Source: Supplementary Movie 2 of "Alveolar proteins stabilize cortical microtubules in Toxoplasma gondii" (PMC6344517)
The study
The authors tag GAPM1a, a membrane protein of the inner membrane complex (the flattened vesicles and cytoskeleton under the parasite's plasma membrane), with an auxin-inducible degron (AID), so that adding the plant hormone IAA triggers its degradation. They then test what the protein does in the parasite, including in movement.

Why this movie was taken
It is the untreated (no IAA) control of a pair; the partner movie shows parasites treated with IAA for 4 h. Live extracellular GAPM1a-AID tachyzoites were placed on poly-L-coated coverslips and imaged continuously for about 1 min. Green is presumably the mNeonGreen in the GAPM1a-AID tag. Left panel: green fluorescence alone. Right panel: the same field, with green apparently overlaid on a transmitted-light image (the paper does not describe the panels). The printed clock runs from 1 to 50 s over 50 frames, about 1 s apart. Scale bar 5 µm.

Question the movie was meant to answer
Do parasites with GAPM1a present move on a flat coated surface, and if so, how?

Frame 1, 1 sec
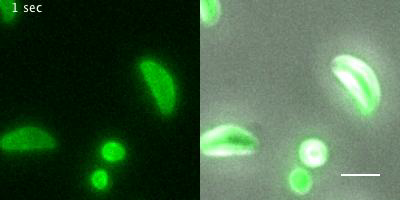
These are extracellular Toxoplasma tachyzoites, crescent-shaped cells whose form depends on a cortical shell: plasma membrane, the flattened vesicles of the inner membrane complex (IMC), an alveolin network and, beneath it, 22 subpellicular microtubules spiralling back from the apical pole. GAPM1a spans the IMC membranes and is thought to help tie them to this cytoskeleton. From other work, the IMC also anchors myosin A, which drives actin coupled to secreted adhesins such as MIC2 rearward, so that the parasite glides forward without cilia or shape change. On flat surfaces this typically gives circular gliding, helical gliding or upright twirling. Without IAA, GAPM1a should remain, so the movie tests what an intact cortex allows.

At 1 s GAPM1a-AID is plainly present: two parasites lying on their sides are curved, tapered and about 7 µm long, with signal across the whole body, as expected when a shell around the cell is viewed without optical sectioning. Two neighbouring profiles are round, about 3 µm wide and brighter. They are probably tachyzoites standing on one pole, their label stacked along the light path, although rounded, damaged cells would look similar. A further parasite is cut off at the field edge. One frame cannot show which are moving, or which pole leads.

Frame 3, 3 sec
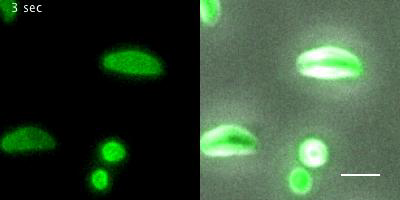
One parasite is now gliding along a curved path, which fits the start of circular gliding. Between 1 and 3 s it advances end-first by about 4-5 µm, roughly 2 µm/s, while its long axis turns about 50° anticlockwise and its concave side faces the inside of the turn. The trailing end follows the leading one, so this is not a pivot about a stuck pole. Flow is unlikely because its neighbours stay put.

From other work, tachyzoites lead with the apical pole, so the leading end is probably apical; rearward drive from myosin A against adhesins bound to the coating would push the cell forward. The body keeps its crescent form, and its curvature, with the spiral cortex, probably bends the path.

The other side-lying parasite stays in place despite retaining GAPM1a-AID, so the protein's presence does not mean constant movement. The round profiles also stay put, but spinning about a vertical axis could go unnoticed.

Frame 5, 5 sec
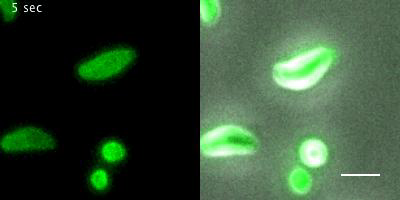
The moving parasite keeps gliding but now also appears to roll about its long axis, so helical gliding fits better than the circular gliding I suggested at 3 s. It advances end-first another 3-3.5 µm (about 1.6 µm/s). Its bulging side, which faced away from the neighbouring parasites at 3 s and still mostly did at 4 s, faces toward them by 5 s. A rigid crescent would show this reversal if it turned over by roughly half a turn; active bending is possible but less likely, since body length barely changes.

Myosin A was long assumed to follow the spiral of the cortical microtubules, which would give both thrust and torque; newer work finds actin transport along the cortex too variable in direction for fixed tracks and suggests that self-organised actin flow sets the push (PMC11631758). Either way, drive oblique to the long axis is the probable source of the roll. The axis turns another 30° anticlockwise even though the concave side now faces outward, so body curvature alone does not set the path. The leading end looks the blunter one, leaving its apical identity unproven.

The other parasites stay in place.

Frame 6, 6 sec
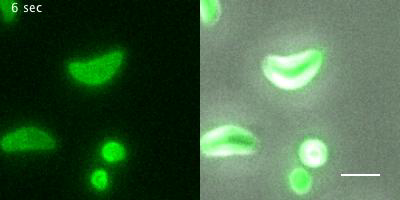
The moving parasite glides on and seems to complete the roll that began before 5 s, which strengthens the helical reading. It advances about 1.4-1.5 µm in this second, close to its earlier pace, with the same end leading. Its crescent is now in fuller profile, bulging toward the neighbouring parasites and hollow on the far side, while the distance between its ends stays near 7.5 µm. A stiff, curved cell turning about its long axis would look like this; some flexing cannot be excluded.

The anticlockwise turning has stopped, and the axis swings back by about 5°, with the leading end shifting toward the new concave side. Steering therefore probably depends on which face of the curved cortex touches the coating, since that determines where adhesins pulled by myosin A can grip. If so, the path should change with each roll instead of closing into a circle.

The other parasites remain in place.

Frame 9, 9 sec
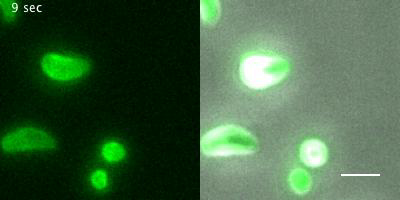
The gliding parasite keeps advancing, but by 9 s it has begun to roll again and probably to lift its leading half off the coating. From 6 to 8 s it moves at about 1.4 µm/s while its axis turns about 30° clockwise, toward the concave side, which supports the idea that the face gripping the surface steers the cell.

From 8 to 9 s the leading end slows to about 0.8 µm/s while the trailing end keeps closing in. The body's projected length falls from about 7 to just over 6 µm, its hollow side flattens, and its leading half becomes much brighter in transmitted light. GAPM1a-AID also brightens there, too quickly for new synthesis, so more cortex probably now lies along the light path. A rigid crescent rolling and tilting upward explains this without contraction, though some flexing is possible. It could be the next helical turn or a move toward upright twirling.

The other parasites stay put.

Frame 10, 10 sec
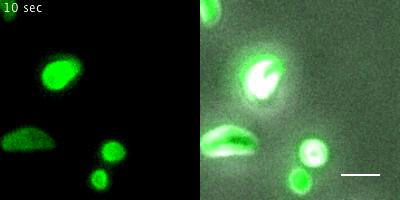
The gliding parasite seems to be tipping further upright, and its travel gives way mostly to a sideways swing. Its projected length drops from just over 6 µm to about 5.5 µm. GAPM1a-AID brightens across most of the body while the side-lying neighbour dims slightly, so a display rescaling alone cannot explain it. More labelled cortex probably lies along the light path, as in the standing-type profiles. The shift is too fast for protein synthesis and fits a stiff shell changing pose.

The axis swings about 40° anticlockwise, reversing the 6-8 s turn. The leading end moves nearly 3 µm toward the side-lying neighbour and the trailing end advances only about 1 µm. Probably the front has lost adhesive grip while myosin A still pulls on adhesins farther back, turning thrust into torque. This could be the lift-and-flip of helical gliding or entry into twirling; only continued spinning in place would show the latter.

The other parasites stay put.

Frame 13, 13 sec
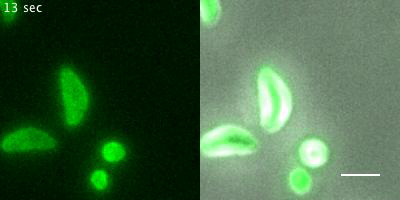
The gliding parasite comes out of its upright pose by swinging down and rolling over, which favours the lift-and-flip of helical gliding over entry into twirling. From 10 to 11 s its axis turns another 40° or so anticlockwise, with the leading end sweeping about 3 µm while the trailing end shifts only about 1 µm. GAPM1a-AID is then dim in the leading half but still bright behind, so the front has probably settled first while the rear stays tilted, perhaps acting as the pivot.

By 12-13 s the projected length is back to 7-7.5 µm and the label matches the side-lying neighbour, despite display rescaling at 13 s. This reversal supports tilting of a stiff shell over contraction or protein loss. The bulge flips to the side facing the round neighbours between 12 and 13 s, indicating roughly a half-roll while the axis hardly turns. Myosin A pulling along spiral tracks could supply that torque. Forward travel slows to below 1 µm/s in the last second.

The other parasites stay put.

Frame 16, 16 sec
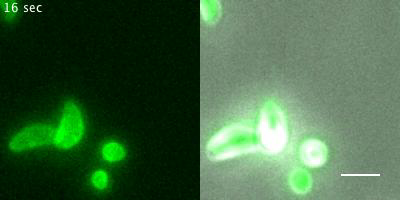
The gliding parasite resumes steady forward movement and runs into its side-lying neighbour, then probably starts another lift of its front against it. From 13 to 15 s both its ends advance about 1.5 µm/s, and the axis turns roughly 30° clockwise, toward the concave side, again fitting steering by the gripping face. From other work, helical gliding alternates a clockwise arc with a half-roll and a lift and flip of the apical end (PMC3906025), which is the order seen here. At 15 s a small bright GAPM1a-AID patch marks where the two labelled cortices overlap.

By 16 s the projected length falls from about 7 to 6 µm and the leading half brightens in both fluorescence and transmitted light, as at 9 s. Overlap adds signal, but the extent suggests the front is also tilting up.

The neighbour moves for the first time, turning about 10° by 16 s: its near end rises toward the glider's rear and its far end is drawn about 1 µm toward the glider. A simple shove would push it away, so the glider's adhesins may be hauling it rearward by myosin A, or it has begun gliding itself. The round profiles stay put.

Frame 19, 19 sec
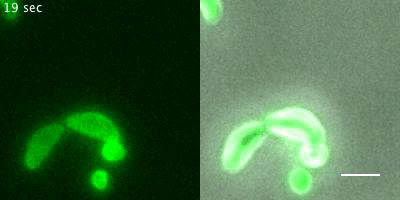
The glider repeats its lift-and-flip, now against its neighbour, so helical gliding looks recurrent. At 17 s its projected length is about 5.5 µm and GAPM1a-AID brightens sharply, consistent with labelled cortex stacking as the stiff cell tips up. By 18 s it lies flat again with the label dimmed: its axis has swung about 60° anticlockwise, the front sweeping roughly 6 µm to the round cell while the trailing end shifts only about 1 µm. Rear adhesins probably hold the pivot while myosin A supplies torque. By 19 s the bulge has flipped to the outer side with little turning, a half-roll as at 12-13 s.

The neighbour turns about 30° in the same sense, mainly between 17 and 18 s: its far end sweeps about 3 µm while its near end stays at the glider's rear. It then nearly stops, favouring passive dragging through a sticky contact, although a sweep this large at the far end leaves room for its own motor. The round cells stay put, even where the glider's front overlaps one, so they are probably firmly attached.

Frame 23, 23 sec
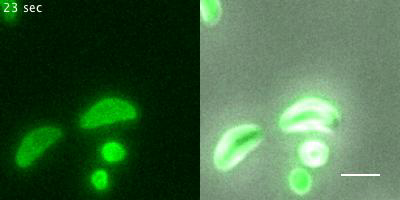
The glider frees its front from the round cell with a third lift-and-flip, supporting a repeated helical cycle over twirling. At 21 s its projected length drops from about 7 to under 6 µm and GAPM1a-AID brightens, as expected when a stiff shell tips up. By 22 s the front has swung about 80° anticlockwise and is dim while the rear stays bright, so the front has probably settled first, as at 11 s. The axis then swings back some 50° by 23 s as the bulge flips sides and full length returns. The 22 s transmitted-light image shows an intermediate pose, probably because it was taken slightly after the fluorescence. The rear stays within about half a micrometre from 21 to 23 s, so it probably remains the adhesive pivot for myosin A torque.

The side-lying neighbour creeps away, its far end advancing about 1.2 µm over 4 s and still moving after contact breaks. Passive dragging, which I favoured at 19 s, therefore cannot be the whole story; slow gliding of its own is plausible. The round cells stay put.

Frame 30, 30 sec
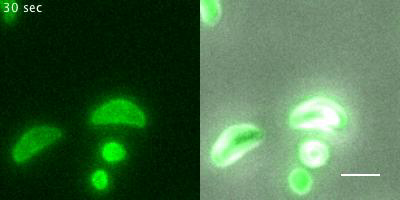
The glider keeps running its lift-and-flip cycle but loses nearly all forward progress, so it now seems to be doing helical gliding on a stuck rear. Its rear creeps just over 1 µm by 25 s, then stays within about half a micrometre. Tipped-up poses with brighter GAPM1a-AID appear at 25 and 27 s. At 25 and 28 s the front has swung some 50-80° anticlockwise; by 30 s it lies flat again, pointing nearly as it did at 24 s. With the 22 s swing, that gives a cycle of about 3 s.

From 28 to 30 s the bulge passes from one side to the other through a straight-edged profile, as a rolling rigid crescent would, while the axis sweeps nearly 70° back clockwise. From other work, helical gliding consists of such a clockwise arc with a half-roll, followed by a lift and flip of the apical end, whereas twirling parasites stay upright and keep turning one way (PMC3906025). The pattern is therefore helical with its advance blocked, and the lifting end is probably apical. Torque persists without thrust, probably because rear adhesins are not being released.

The neighbour's far end drifts under 1 µm while its near end holds, leaving active gliding uncertain. The round cells stay put.

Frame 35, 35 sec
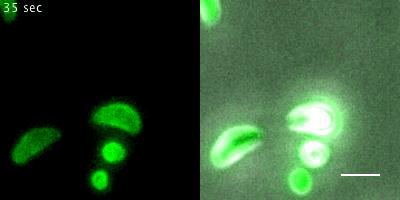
The glider completes another cycle of its anchored lift-and-flip without advancing: thrust is still blocked while torque persists. At 31 s it tips up, its projected length falling to about 5.5 µm and GAPM1a-AID brightening sharply. By 32 s it has come down with the front swung some 80° anticlockwise, the rear still brighter and perhaps tilted. The front then sweeps back 33-44° per second, and at 34 s the cell lies almost as it did at 30 s, its rear within about half a micrometre.

The bulge changes sides during the lift and returns through a straight-edged pose at 33 s. At one image per second this could be a full roll in one sense or a half-roll undone by the flip. Probably, myosin A torque rolls the stiff crescent along the coating, swinging the front clockwise until the curved body becomes unstable and flips back. The swings cancel, unlike the one-way rotation of twirling. This cycle takes about 4 s, not 3.

By 35 s the axis has turned another 15° or so clockwise. The neighbour barely shifts, and the round cells stay put.

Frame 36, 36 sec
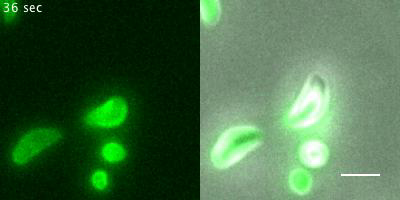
The glider launches another anchored lift-and-flip about 5 s after the one at 31 s, so myosin A torque has outlasted the loss of forward travel. Its projected length in GAPM1a-AID falls from about 6.5-7 to 5.5-6 µm, and a bright patch appears along its hollow edge. The side-lying neighbour brightens much less, so display rescaling cannot account for this; labelled cortex probably stacks along the light path as the stiff shell tips up.

The bulge flips toward the round cells as the axis swings some 40° anticlockwise. The transmitted-light image, probably taken slightly later as at 22 s, shows about 70° of swing and a body again about 7 µm long. Lifting, rolling and much of the sweep therefore seem to fit within about a second. The clockwise returns from 32 to 34 s covered 33-44° per second, so what chiefly sets the flip apart is that the front leaves the coating, which fits a crescent toppling from an unstable pose.

The rear slips back by up to about 1 µm, so its anchor probably yields slightly. The other parasites stay put.

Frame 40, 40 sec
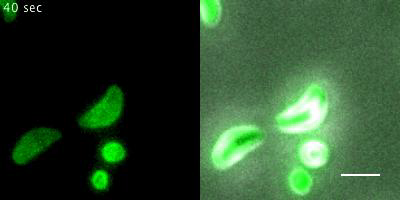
The glider completes one anchored lift-and-flip and runs straight through a second, so its motor still works although the cell gains no ground. By 37 s it lies flat again, about 7.5 µm long with dimmer GAPM1a-AID, its front swung farther anticlockwise. By 38 s the front has swept back clockwise through about 80°, close to the round cell, and the bulge has changed sides. The 37 s transmitted-light image catches this sweep midway, with the body still long and flat. At 39 s the cell tips up, brightening and shortening to about 5.5 µm, and by 40 s it is down again after a roughly 50° anticlockwise swing.

These lifts are 3 s apart, against 5 s before. The clockwise return can be as fast as the flip, yet it happens with the body flat and unbrightened, so the two strokes differ in whether the front leaves the coating.

The rear slips back about 1 µm between 39 and 40 s, suggesting its adhesive anchor yields during flips while myosin A probably keeps supplying torque. The other parasites stay put.

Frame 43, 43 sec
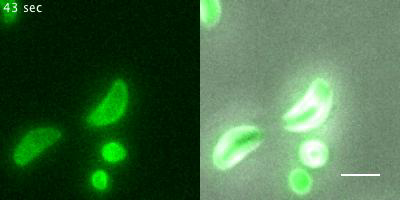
The glider pauses its flip cycle and regains a little ground, so thrust briefly outweighs torque. From 40 to 43 s both ends shift about 1 µm toward the front, the axis turns only about 10° anticlockwise and the bulge keeps facing the round cells.

The steps are uneven. By 41 s the rear has moved up about 0.7-1 µm, recovering what it lost at 39-40 s, while the front hardly moves and the projected length falls from nearly 7 to just over 6 µm. The cell then holds this pose through 42 s, with the leading half brighter in transmitted light, so the front has probably tilted off the coating. At 43 s the front reaches forward about 1 µm and full length returns. This resembles an inchworm step, but a stiff cell tilting up and settling explains it without contraction. No wide swing accompanies this lift, so a partial tilt does not by itself commit the cell to a flip.

The rear anchor has yielded again, now in the forward direction, probably as adhesins there were released or pulled rearward. The other parasites stay put.

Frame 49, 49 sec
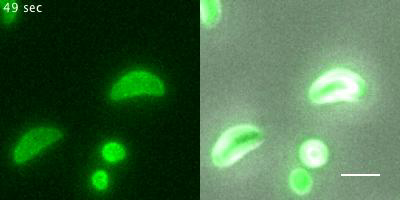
The glider's rear anchor lets go and helical gliding resumes, so the stall since about 23 s was reversible and not a failed motor. From 43 to 46 s the cell rolls with little net travel. Its bulge, facing the round cells, flattens into a straight-edged profile at 45-46 s and lies on the opposite side by 47 s. Projected length stays near 7.5 µm without the sharp GAPM1a-AID brightening of earlier flips, so this half-roll probably happens flat on the coating. It follows the flip at 39-40 s, as the flat rolls at 12-13, 28-30 and 37-38 s followed theirs, so it is probably the delayed second half of that cycle.

Once rolled, the cell speeds up. The front advances about 1.5 µm/s, and the rear follows at about 0.9 µm/s, then 2 µm/s in the last second. The axis turns some 40° clockwise toward the new concave side, again fitting steering by the gripping face. This clockwise arc with a half-roll is the travelling stroke described for helical gliding (PMC3906025). Probably the roll freed the stuck rear adhesins, restoring thrust from myosin A.

The side-lying neighbour barely shifts; the round cells stay put.

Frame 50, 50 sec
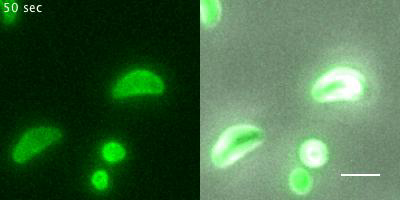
The glider seems to begin another lift as the movie ends, so its renewed thrust is probably giving way to torque again. Its front stays in place while the rear closes in by about 0.4 µm, down from about 2 µm/s in the previous second. Projected length shortens slightly, from about 7 to 6.6 µm, the hollow side flattens and the leading half brightens in transmitted light. This combination preceded the lift at 9 s and fits a stiff crescent starting to roll and tilt its front off the coating. GAPM1a-AID has not brightened sharply, so the cell is not yet upright, and whether it would flip cannot be seen.

The other parasites stay put. With GAPM1a retained, this movie therefore shows one clear glider, moving helically with intermittent rear anchoring and regaining its crescent after every lift. That shows an intact cortex permits such motility; whether GAPM1a is required depends on the IAA partner movie.

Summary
A *Toxoplasma* tachyzoite glides as a stiff, curved cell. From other work, myosin A anchored in the IMC moves actin-coupled adhesins along the cortex, mostly rearward; whether fixed spiral tracks or self-organised actin flow set its direction is debated (PMC11631758). Drive oblique to the long axis would give both thrust and torque. GAPM1a-AID stays visible throughout. One parasite glides end-first at about 1.5-2.5 µm/s from 1 to 8 s, rolling by 5 s. It tips up at 9-10 s, swings, and lies flat again by 12-13 s. It meets its side-lying neighbour at 15-16 s, which shifts and turns, then flips clear by 18 s. From about 23 s its rear is mostly anchored, and it rolls and flips every 3-5 s with little progress until 40 s. It creeps at 40-43 s, rolls flat at 43-47 s, glides again to 49 s, and begins another lift at 50 s. Each brief shortening, often with GAPM1a-AID brightening, reverses within seconds, as tilting of a rigid shell predicts. The round cells stay put.

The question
Partly answered. Yes, a parasite retaining GAPM1a moves on the coated surface, mainly by helical gliding: it advances end-first (1-8, 13-15 and 47-49 s), rolls so that its bulge changes sides (3-5, 12-13, 28-30 and 45-47 s), and repeatedly lifts and flips (9-11, 17-18, 21-22, 27-28, 31-32, 35-37 and 39-40 s). The clockwise arcs with half-rolls, separated by anticlockwise flips of the leading end, match the published helical cycle and suggest that this end is apical (PMC3906025). The first 5 s turn anticlockwise, the sense of circular gliding, but no circle closes. The round cells probably do not twirl: the lower one's oval outline keeps its orientation throughout, while the upper is too circular to be sure. Only one cell clearly glides; its side-lying neighbour mostly shifts around contact, so the movie cannot tell how common movement is. It shows that GAPM1a's presence is compatible with gliding, not that gliding requires it. In the IAA partner movie, a parasite with only a small patch of label still shifts in short bursts and repeatedly tips upright, so loss of most label does not abolish movement in that one cell, though loose attachment could contribute.

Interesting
First, the glider keeps rolling and flipping while its rear stays nearly fixed (about 23-40 s), then recovers. Rear adhesins may be released too slowly, blocking thrust but not torque. In other work, suppressing the ROM4 protease, which sheds adhesins, makes most parasites twirl on their posterior ends (PMC2858701), which fits. The anchoring is fairly certain, its cause is not. Traction force or interference reflection microscopy with live labelling of surface MIC2 could test it.

Second, the flat glider often turns toward its concave side (anticlockwise at 1-3 s, clockwise at 6-8, 13-15 and 47-49 s), but not at 3-5 s. The face gripping the coating may steer the cell. Confidence is moderate for the pattern, low for the mechanism. Fast 3D imaging of roll angle and contact area, in cells with normal or altered curvature, could test it.

Third, the neighbour's far end moves toward the glider at 15-16 s, sweeps about 3 µm at 17-18 s, and the cell creeps on after contact breaks. The glider may haul another cell by its adhesins, or contact may trigger gliding. Confidence is low, from one encounter. Presenting immobilised or myosin A-depleted parasites to gliders would separate these.

